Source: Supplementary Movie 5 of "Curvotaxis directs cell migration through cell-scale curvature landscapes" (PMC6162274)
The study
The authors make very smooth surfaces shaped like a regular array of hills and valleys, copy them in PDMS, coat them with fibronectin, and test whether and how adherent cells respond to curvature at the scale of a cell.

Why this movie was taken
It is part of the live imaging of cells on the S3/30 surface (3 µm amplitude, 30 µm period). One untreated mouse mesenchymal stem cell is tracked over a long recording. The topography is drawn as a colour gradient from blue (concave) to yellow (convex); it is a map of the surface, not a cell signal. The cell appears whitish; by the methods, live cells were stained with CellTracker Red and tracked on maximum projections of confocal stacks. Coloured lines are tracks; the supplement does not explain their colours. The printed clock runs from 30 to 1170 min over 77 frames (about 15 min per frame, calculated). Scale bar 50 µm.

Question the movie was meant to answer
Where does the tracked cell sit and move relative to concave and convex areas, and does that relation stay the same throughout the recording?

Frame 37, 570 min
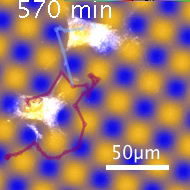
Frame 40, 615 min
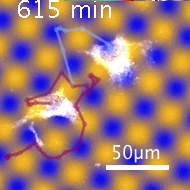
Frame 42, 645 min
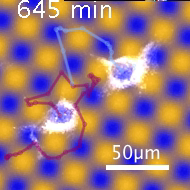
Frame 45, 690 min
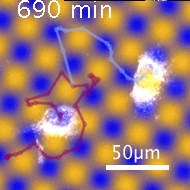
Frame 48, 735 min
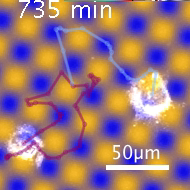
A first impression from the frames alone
A detached tail piece behaves like a long-lived, shape-changing cytoplast. Frames: the tail thread still reaches the lower daughter at 510 min. At 540 min its distal part widens into a small lamella-like patch. At 570 and 615 min it is a curved piece with no visible connection to either daughter. It stays CellTracker-bright to 1170 min, about 10 h, while bending into a crescent, elongating, shifting off the valley edge, shortening to a compact clump and changing outline again late. Passive debris would be expected to keep its shape or fade. Established: anucleate fragments of other cells can stay alive and crawl. Inference: this is a sealed fragment that keeps some actin and adhesion dynamics, released soon after division. The notes treat it only as a static remnant or possible guide.

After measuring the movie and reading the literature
A shed cell tail keeps changing for hours
In one stem cell, a small piece of tail left behind around division kept its dye, changed shape and shifted a few micrometres while no cell body visibly touched it, but whether it was alive was not tested and daughter cells touched it before and after.

The decisive tests of the cytoplast idea, for membrane sealing, actin, viability and DNA, cannot be run on this one-dye, 15 min movie. What follows rests on one piece from one cell.

A mouse mesenchymal stem cell divides near 500 min and leaves a bright scrap of tail. The scrap and its shape changes are real; its proposed ten hours of isolation are not. The tail lost visible continuity with the mother at about 300-315 min, well before division. Two fragments then came into line by 420 min, and the thread reached the rounded cell at 480-495 min. After division the piece widened and separated, but the same daughter crept back over it at 720-735 min. Summed dye was about twice as high afterwards at all five thresholds (mean 36 to 70 at the middle one). Early values are lowered by fragmentation, yet added material is quite possible.

The best evidence is 780-900 min, nine frames, when the nearest detected cell, including one clipped by the frame edge, is 10-24.5 um away. Dye sum and area stay level. The piece lengthens from aspect ratio 1.9 to 4.5 and shortens to 2.0, with the same rise and fall at five of five thresholds, grows a side lobe, and moves 6-9 um in an hour. The map does not drift. The compaction at 930-945 min is weaker evidence, since the other daughter is then about 4-5 um away.

One control speaks only weakly for this. In Movie 3's rendering the piece moves at most 5.0 px, against 0.3-3.8 px for six static specks, and a thin speck overlaps it in aspect ratio. The outline comparison favours real change, but against a single smaller speck.

Two other tail remnants in Movie 3 also rearrange; their displacements may include jumps between beads, so I give no frequency. Movie 3 contains the same cell, so it does not repeat the main piece. Movies 6 and 7 are too short and coarse to count.

I favour an active retraction-derived fragment at about 55%, with passive recoil or tugging at 30%. Activity is inferred from shape.

The source paper's searched passages and Figs 2-5 and 7 do not mention or plot it. Blebbisomes, motile pieces left attached after retraction and also made by mouse embryonic fibroblasts, are the nearest known case; MSC retraction-fibre remnants containing actin are another. Only the apparent joining, re-contact and second shedding around one division may be new, and that is unproven.

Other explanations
(a) Passive elastic recoil or tugging through invisible threads: 30%. For: dim links before 540 min; compaction and late shifts with a daughter near. Against: lengthening, lobe growth and shortening over 2 h is not simple recoil, and no thread is seen in 780-900 min.

(b) Late piece contains substantial fresh material from daughter 27, shed at 720-750 min: 50%, compatible with the best explanation. For: about twofold dye sum at all thresholds. Against: the piece is visible in place through the overlap; early sums are lowered by fragmentation and contact frames.

(c) Drift, focus or display artefact: under 5%. For: near-saturated display late. Against: drift 0.1 px or less, maximum projection, specks in place.

(d) Inert debris or an ordinary migrasome: 10%. For: weak Movie 3 control. Against: rise and fall of shape, and up to about 22 um long versus 0.5-3 um for migrasomes.

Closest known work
NEAREST: PMC11906356 (opened by passages), blebbisomes. Same: a part of the cell left attached after one retraction, joined by a nanotube that is severed; no definable nucleus; motile; about 10, up to 20 um; also from mouse embryonic fibroblasts. Differs: continuous blebbing, which cannot be tested here; ours comes from a thin tail around division and is revisited by daughters.

PMC9926842 (opened by passages): human MSCs on fibronectin leave retraction fibres with migrasomes that detach and contain actin and tubulin. Differs: up to 3 um, rounded.

PMC11081009 (opened by passages): proposes 'released cell fragments' for such remnants, citing Mayer et al. 2004 (not opened).

PMC5206284 (abstract only): model of lamellipodial fragments switching between stationary and moving states.

LEFT AS NEW: only the apparent order of joining, re-contact and second shedding around one division.

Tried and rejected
Area before 750 min as growth: rejected, the piece splits and touches cells. First nearest-cell distance: replaced, it missed the clipped cell; the corrected gap is in a check and narrows the contact-free window to 780-900 min. Aspect ratio in Movie 3 as a discriminator: failed, a thin static speck overlaps. Fragment displacement in Movie 3: unreliable because of bead switching. Size-matched inert control: not available; the large static patch near (818,686) was compared only by eye. Automatic fragment count: contaminated by track nodes and the scale bar. Movie 3 micrometre lengths: not used, because its scale bar disagrees with Movie 5.

